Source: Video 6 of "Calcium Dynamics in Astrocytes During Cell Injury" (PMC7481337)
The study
The authors kill single cultured astrocytes with a focused femtosecond laser (photolysis) and film calcium and cell shape in the undamaged astrocytes nearby.

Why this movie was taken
It follows cells attached to a laser-targeted cell. If it is Video 6, these are primary mouse astrocytes expressing Salsa6f under GFAP-Cre: GCaMP6f (green, brighter when calcium rises) fused to tdTomato (red, calcium-insensitive reference). One pseudo-coloured panel; in the fire palette blue/purple is low and orange/yellow high. Whether these frames show a green/red ratio or one channel is unsure; if one channel, brightness also depends on probe amount and cell thickness. The printed clock runs from -100 to 1240 s, with the laser fired at 0; about 4 s per distinct frame (calculated). Scale bar 10 µm. The target is not marked in the frames supplied.

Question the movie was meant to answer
Do the signal and the shape of astrocytes attached to the target change after the laser, and if so where and when?

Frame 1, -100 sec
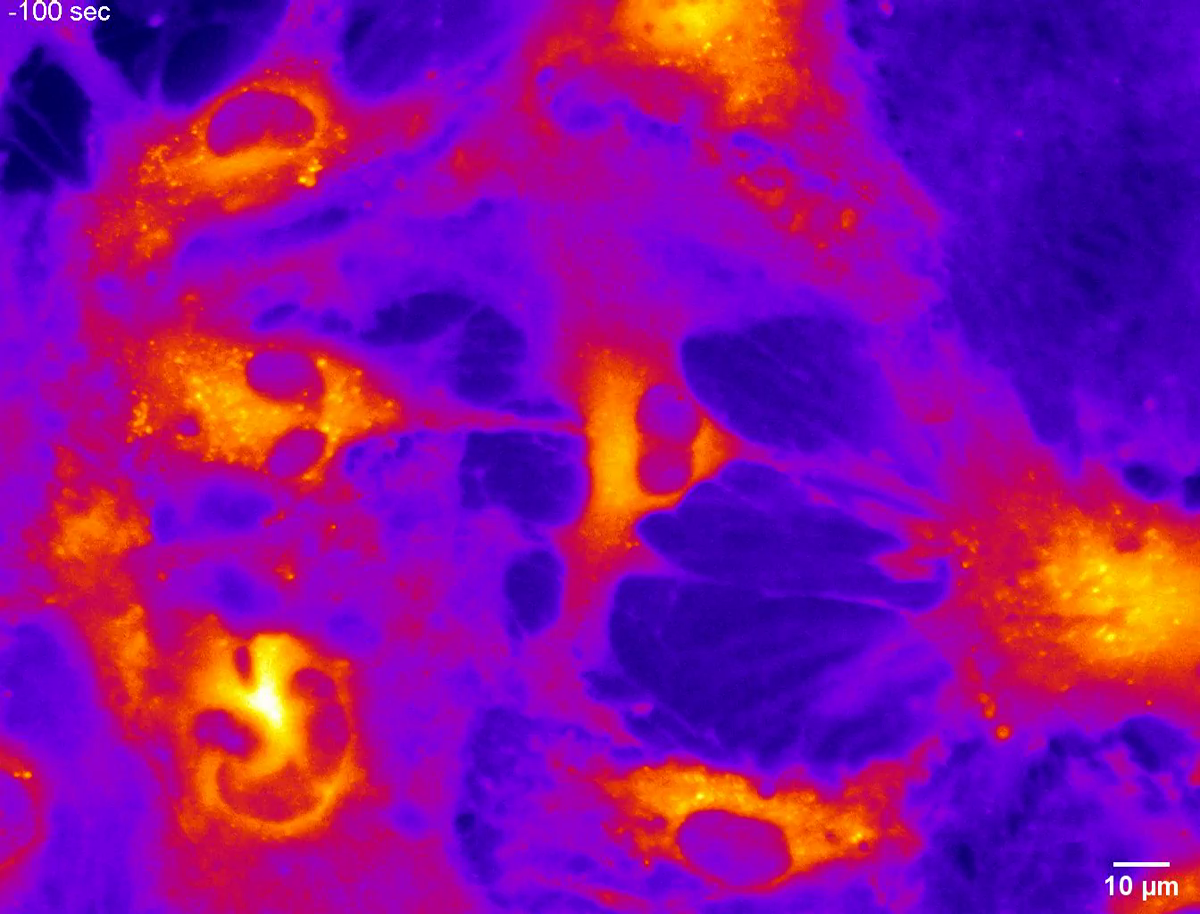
These are cultured astrocytes, probably expressing Salsa6f, spread flat and touching through broad sheets and thin processes. In other astrocyte cultures, neighbours are coupled by connexin gap junctions, which pass small molecules such as IP3, and they also sense released ATP through purinergic receptors that trigger calcium release from the ER. Killing one cell could therefore reach its partners chemically, and also mechanically, since a dying cell stops bearing its share of the tension across their contacts. The laser will test both routes.

At 100 s before the shot, the network is intact. The central astrocyte holds two smooth oval nuclei, either binucleate or closely apposed, and is joined to cells on both sides by narrow processes whose owner cannot be told here. Its edges curve inward between these attachments, as expected of a contractile cell held under tension. Faint straight streaks in the dim areas beside it may be stress fibres in thin or weakly expressing cells.

Signal is strongest in the thick cytoplasm around nuclei and weak in the thin sheets, while nuclei stay dim, consistent with Salsa6f being excluded from them (PMC5747524). This pattern suggests one channel rather than a ratio, so bright cells are not necessarily high in calcium. Bright perinuclear puncta are probably probe gathered in vesicles or lysosomes. Resting calcium must be judged from changes over time.

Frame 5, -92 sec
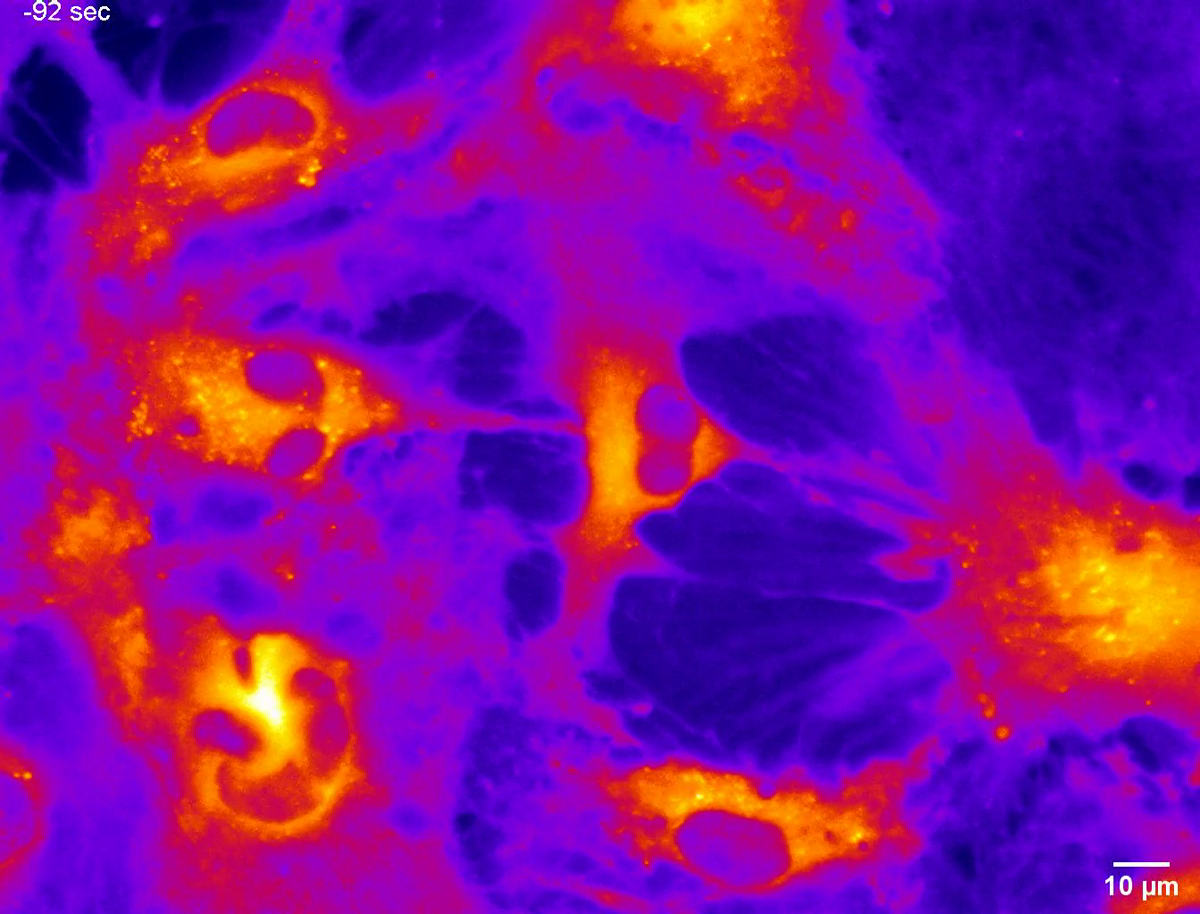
The astrocytes are at rest over these 8 s. No cell shows a calcium rise or a wave passing to a neighbour, and the slight shifts in the dim sheets are no larger than frame-to-frame flicker. Spontaneous transients in other cultured astrocytes typically last seconds to tens of seconds, so this short quiet stretch does not show that the cells are silent, only that none began a clear one here.

The bright cells stay bright and the dim ones dim. That fits differences in probe amount and cell thickness better than brief calcium signals, although steadily different calcium levels remain possible. The central astrocyte keeps its inward-curving edges and the thin processes that join it to both sides, so pull and adhesion are probably balanced for now. The perinuclear puncta also hold their places, as expected of vesicles or lysosomes that are tethered or moving too slowly to show in 8 s.

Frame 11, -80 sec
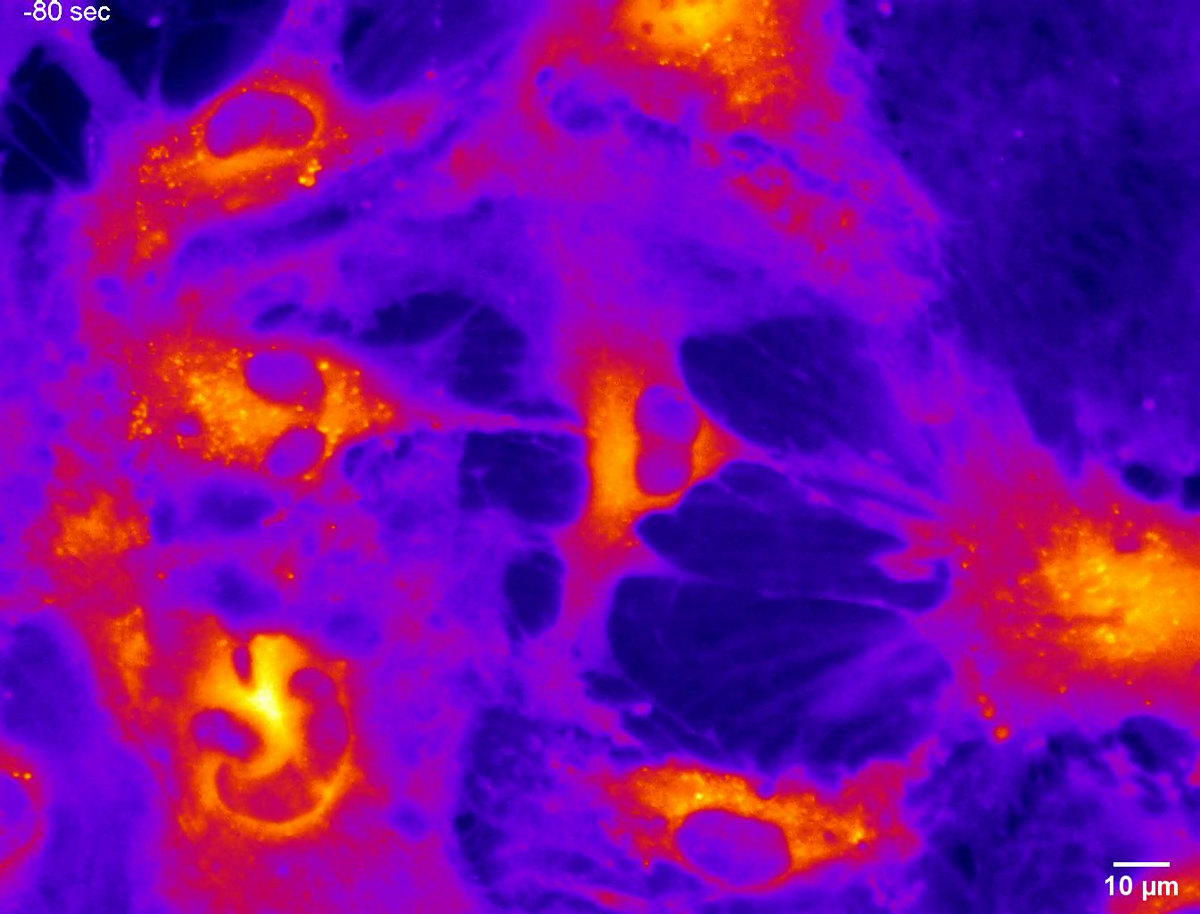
The astrocytes stay at rest: over these 12 s no cell starts a calcium rise of its own and none passes one to a neighbour. The signal is about a tenth weaker by the end, but it falls in one step, in all the cells and in the dim gaps between them together, which points to illumination rather than calcium being cleared or gradual bleaching. A calcium change should begin in particular cells and reach others with a delay; in other astrocyte cultures, waves cross at roughly 10-20 µm per second (PMC5640625), so frames 4 s apart could show neighbours responding in turn, if only coarsely.

The central astrocyte also holds its shape. Its curved edges and the thin processes joining it to both sides keep their positions, so its contractile pull is probably still matched by its adhesions. With 20 s of quiet baseline now recorded, slow spontaneous activity remains possible.

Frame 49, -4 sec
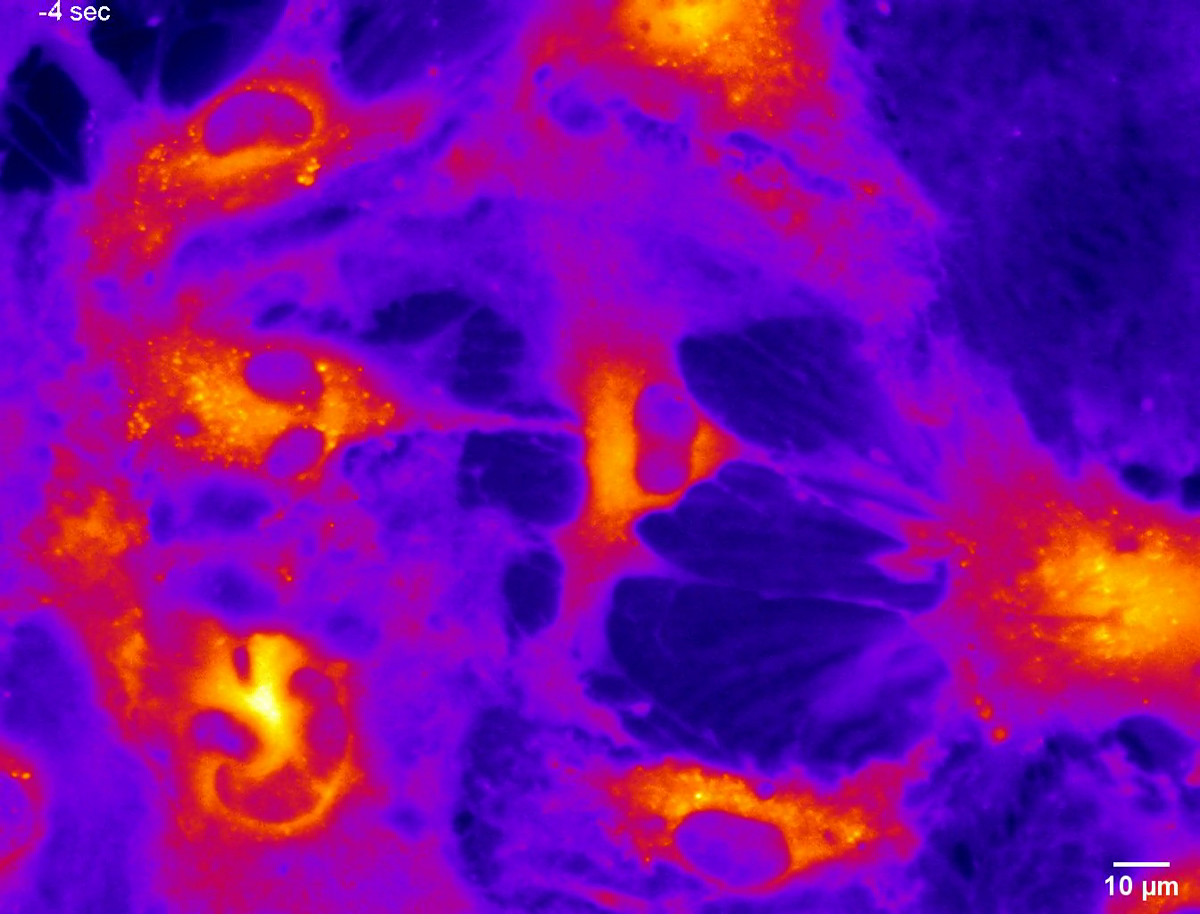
The astrocytes reach the shot still at rest. Over these 76 s no cell shows a sustained calcium rise and no wave passes between neighbours. About 96 s of baseline now makes frequent large spontaneous transients unlikely, although small or slow calcium changes could still be hidden. The brightest cell keeps its intense centre, where thick cytoplasm is packed between the lobes of its nucleus, or between several nuclei. Such steady brightness favours cell thickness and probe amount over a passing calcium signal.

The central astrocyte keeps its concave edges and the processes that join it to both sides, with no clear retraction, so tension and adhesion still appear balanced. Most perinuclear puncta stay clustered, but a few in the sheet beside the upper cell seem to have shifted or faded. This would fit slow vesicle transport or movement out of focus. A fast brightening or retraction after the laser would therefore stand out against this baseline.

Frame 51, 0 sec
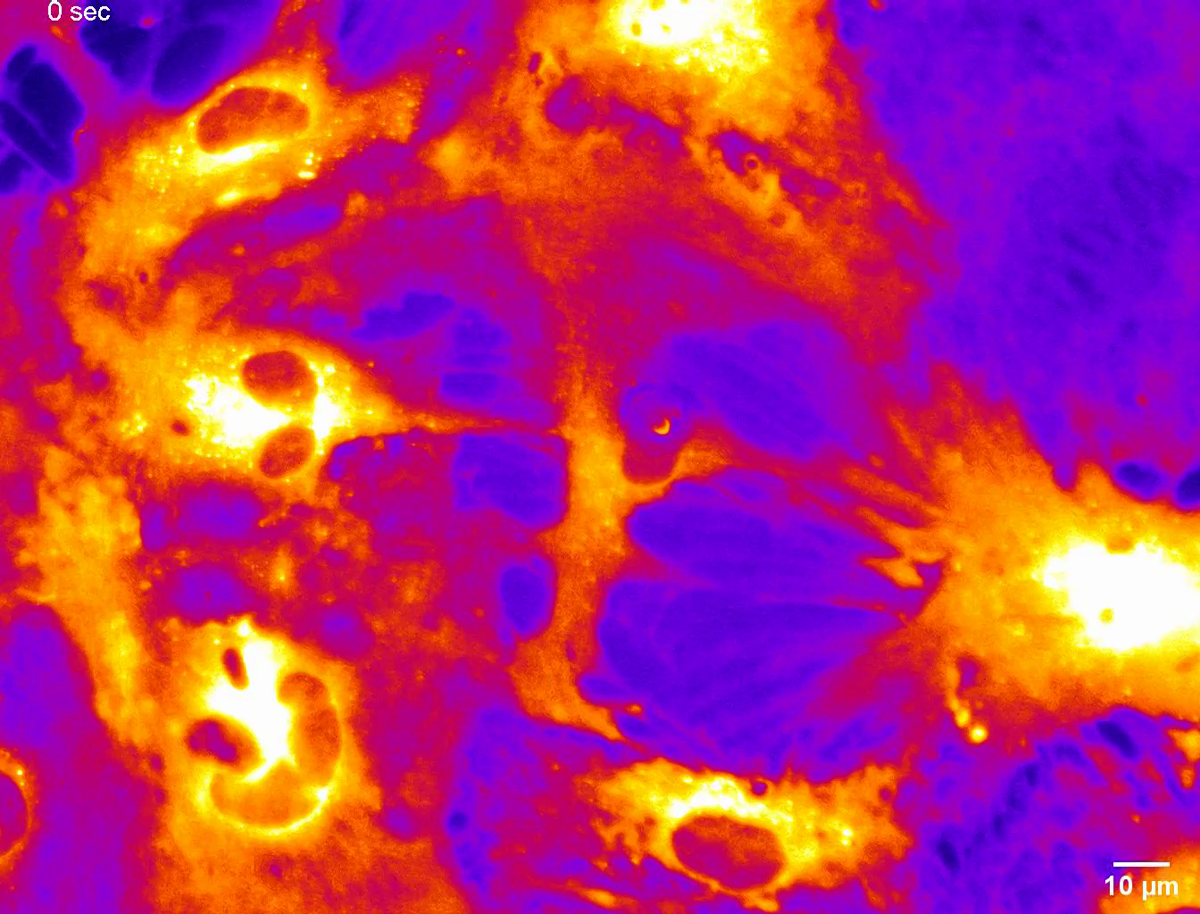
The laser appears to have hit the central astrocyte: its upper nucleus has lost its smooth outline and now holds a rounded, bubble-like body with a bright crescent, and the cytoplasm around it has thinned. This fits photodamage that ruptures membranes and lets probe leak out, although much of the cell's column remains bright. The column also sits about 2 µm further toward the left-hand neighbour than the general shift of the field explains, so the shot probably jolted the cell or released tension on one side of it.

Surrounding astrocytes brighten to about 1.4-1.6 times their resting signal within one 4 s interval, in thin sheets as well as thick perinuclear cytoplasm; the main part of the target's column gains far less. If GCaMP6f contributes to this signal, the likely cause is a cytosolic calcium rise, perhaps ER release driven by ATP or IP3 from the damaged cell, or entry after mechanical disturbance. Dim gaps and bare areas brighten too, so scattered light or an offset adds to it. No wave order is resolved, so the route remains open.

The target's neighbours keep most attachments and have not clearly retracted; their sharper edges could reflect focus or contrast.

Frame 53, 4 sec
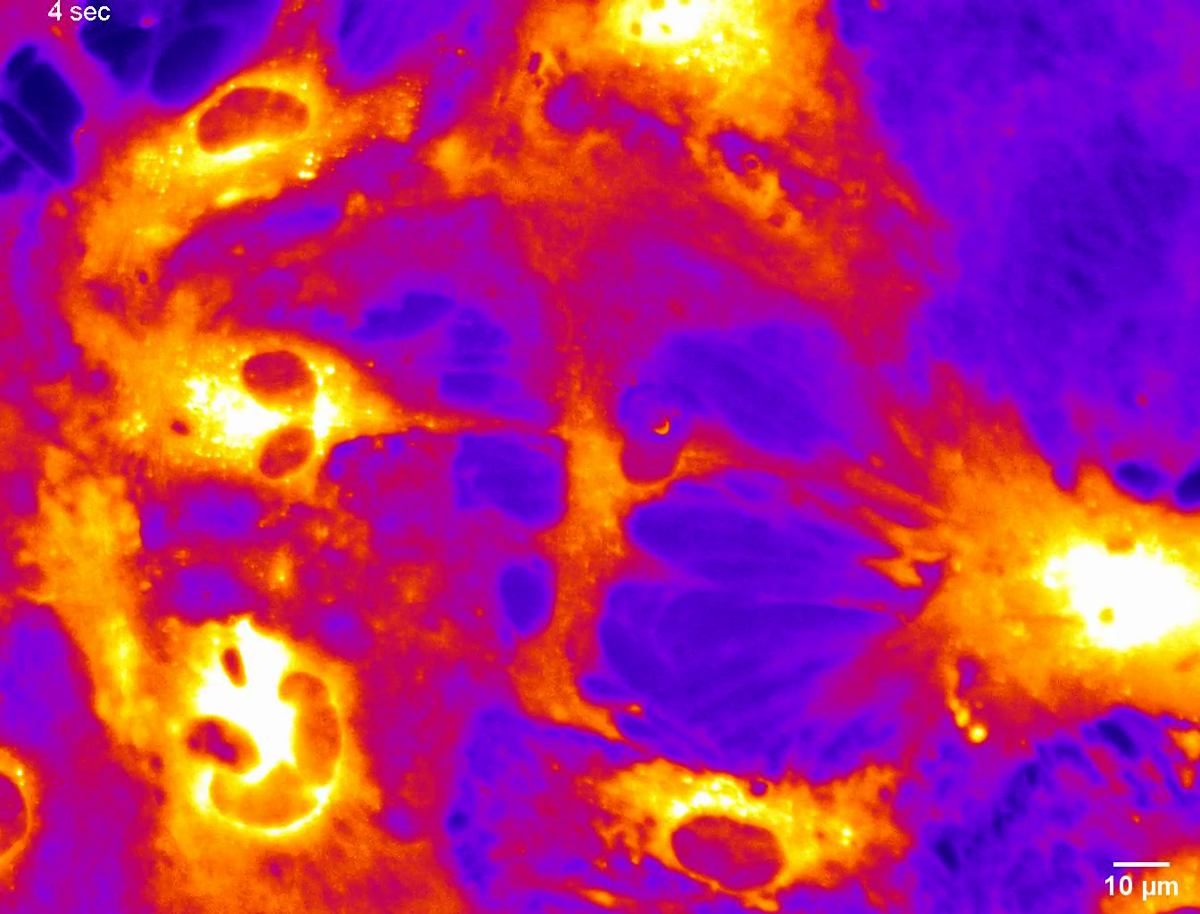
The astrocytes around the target stay bright 4 s after the shot, so a brief flash of scattered laser light is now a weaker explanation for the jump. A sustained calcium rise fits, because GCaMP6f stays bright while ER release or entry through the membrane outpaces pumping, but a lasting change in illumination or focus is not excluded. Thin sheets and dim gaps fade slightly together, which says little about calcium clearance. The astrocyte with the lobed nucleus instead looks a little brighter in its thick cytoplasm, possibly a continuing rise, though one frame cannot establish it. No front passes between cells.

The damaged astrocyte keeps its bubble-like body and bright crescent, while its column and the area around the damaged nucleus dim slightly, consistent with slow probe leakage but similar to the general fading. Its attachments hold, and the large neighbour keeps its fringed edge and tapering processes, so no contractile response is visible yet.

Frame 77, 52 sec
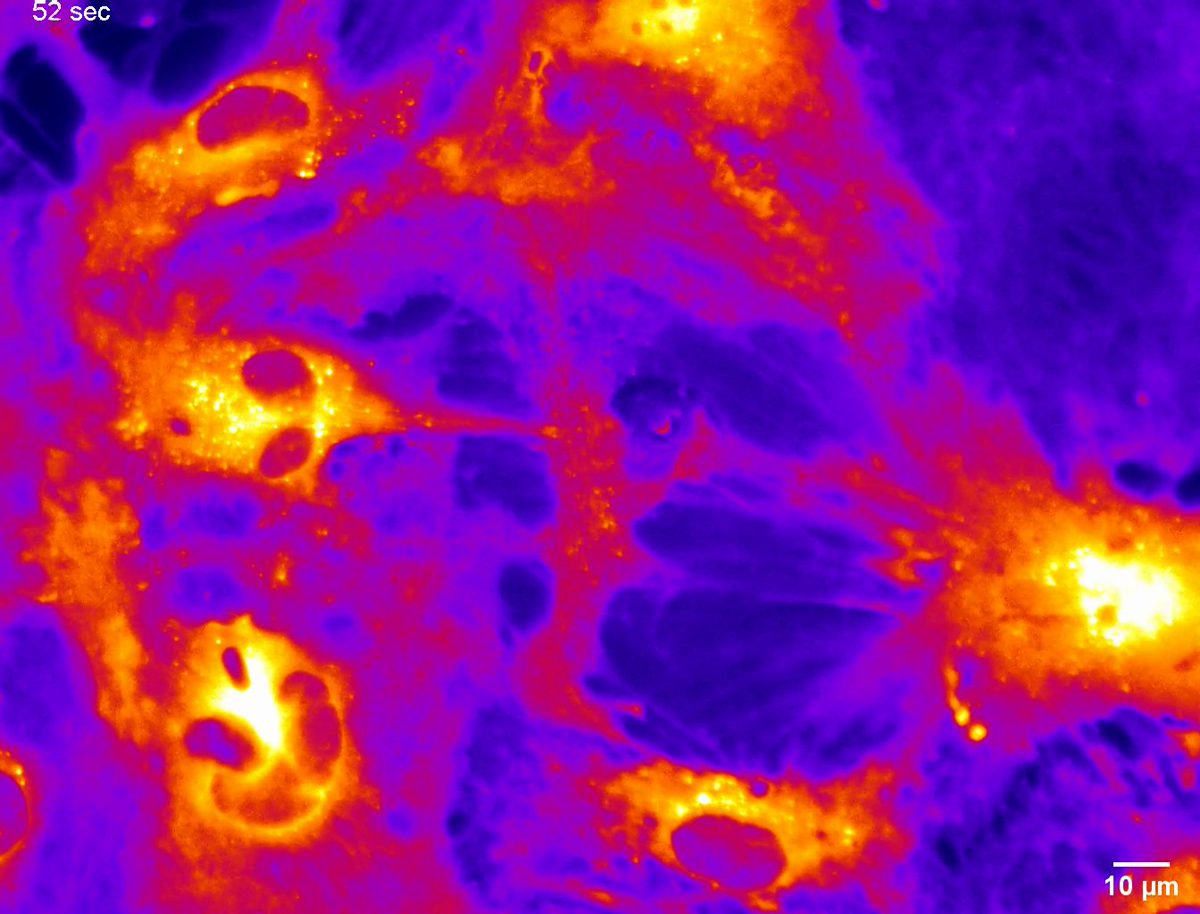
Some astrocytes now pulse. The lobed-nucleus cell and cytoplasm beside it drop at 8 s, brighten again at 12 s, drop at 16 s and rebrighten near 20 and 28 s, more weakly each time, while most cells decline smoothly. The upper-left astrocyte flashes at 40 and 48 s. Pulses confined to one or two cells, returning within a frame to a steady level, are hard to explain by illumination or focus, so they are probably calcium spikes reported by GCaMP6f. Repeated IP3-driven ER release and SERCA refilling could produce them; frames 4 s apart probably undersample them. The other neighbours lose about half to two-thirds of their added brightness by 52 s, but stay above their resting level, through lingering calcium or a lasting change in focus or illumination.

The damaged astrocyte is losing its soluble contents. Its column has faded steadily since the shot, by about a third, from a smooth glow to a grainy remnant, and the rim of cytoplasm around the damaged nucleus largely disappears. Puncta remain, as expected if free Salsa6f escapes through torn membrane while probe in vesicles, lysosomes or aggregates stays behind. The column's outline and contacts persist, so the cell is emptying more than collapsing.

The right-hand neighbour keeps its tapering processes, so no clear retraction is visible.

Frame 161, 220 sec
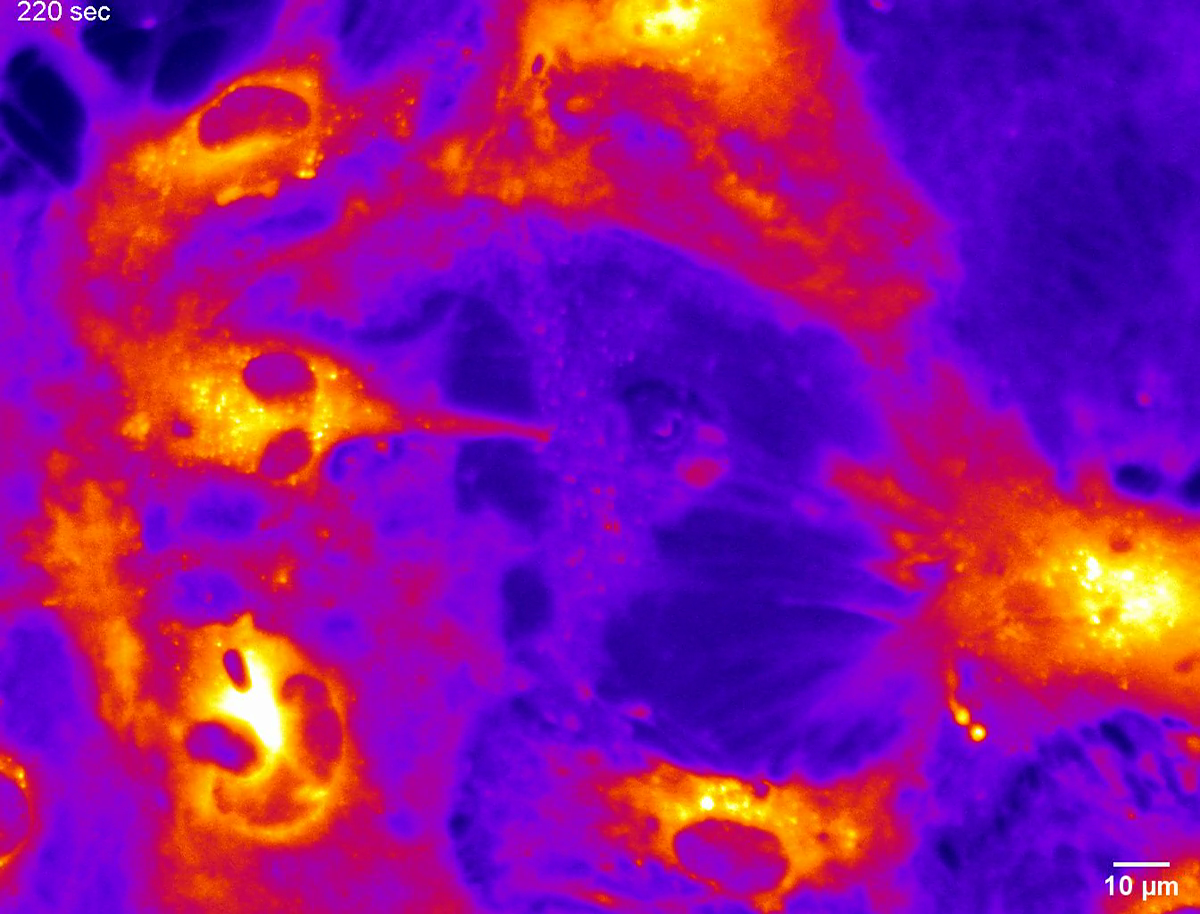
The upper-left astrocyte keeps spiking, at 60, 72 and 84 s, about 12 s apart and weaker each time, and a cell at the lower right brightens briefly near 136 and 172-180 s. Such brief calcium signals, absent in the baseline, suggest that some neighbours are still cycling calcium between ER and cytosol.

The damaged astrocyte drains almost completely. Its column fades quickly until about 136 s and then more slowly, leaving a faint ghost with scattered puncta, which fits soluble probe running out through torn membrane. Beside the damaged nucleus, two patches round up and stay bright, probably resealed cytoplasmic fragments or blebs.

The emptying exposes cell borders. The process from the two-nucleus cell on the left keeps its probe right up to the column, so it belongs to that neighbour. The upper sheet also now ends at a clear edge. Intact neighbours keep their contents, as expected if gap junctions exclude a protein as large as Salsa6f.

The right-hand neighbour's centre dims, perhaps through calcium recovery or bleaching. By contrast, one prong facing the dead cell becomes broader and brighter, suggesting local cytoplasmic thickening or early protrusion. Broad retraction is still absent, so remnants or substrate adhesions probably still carry load.

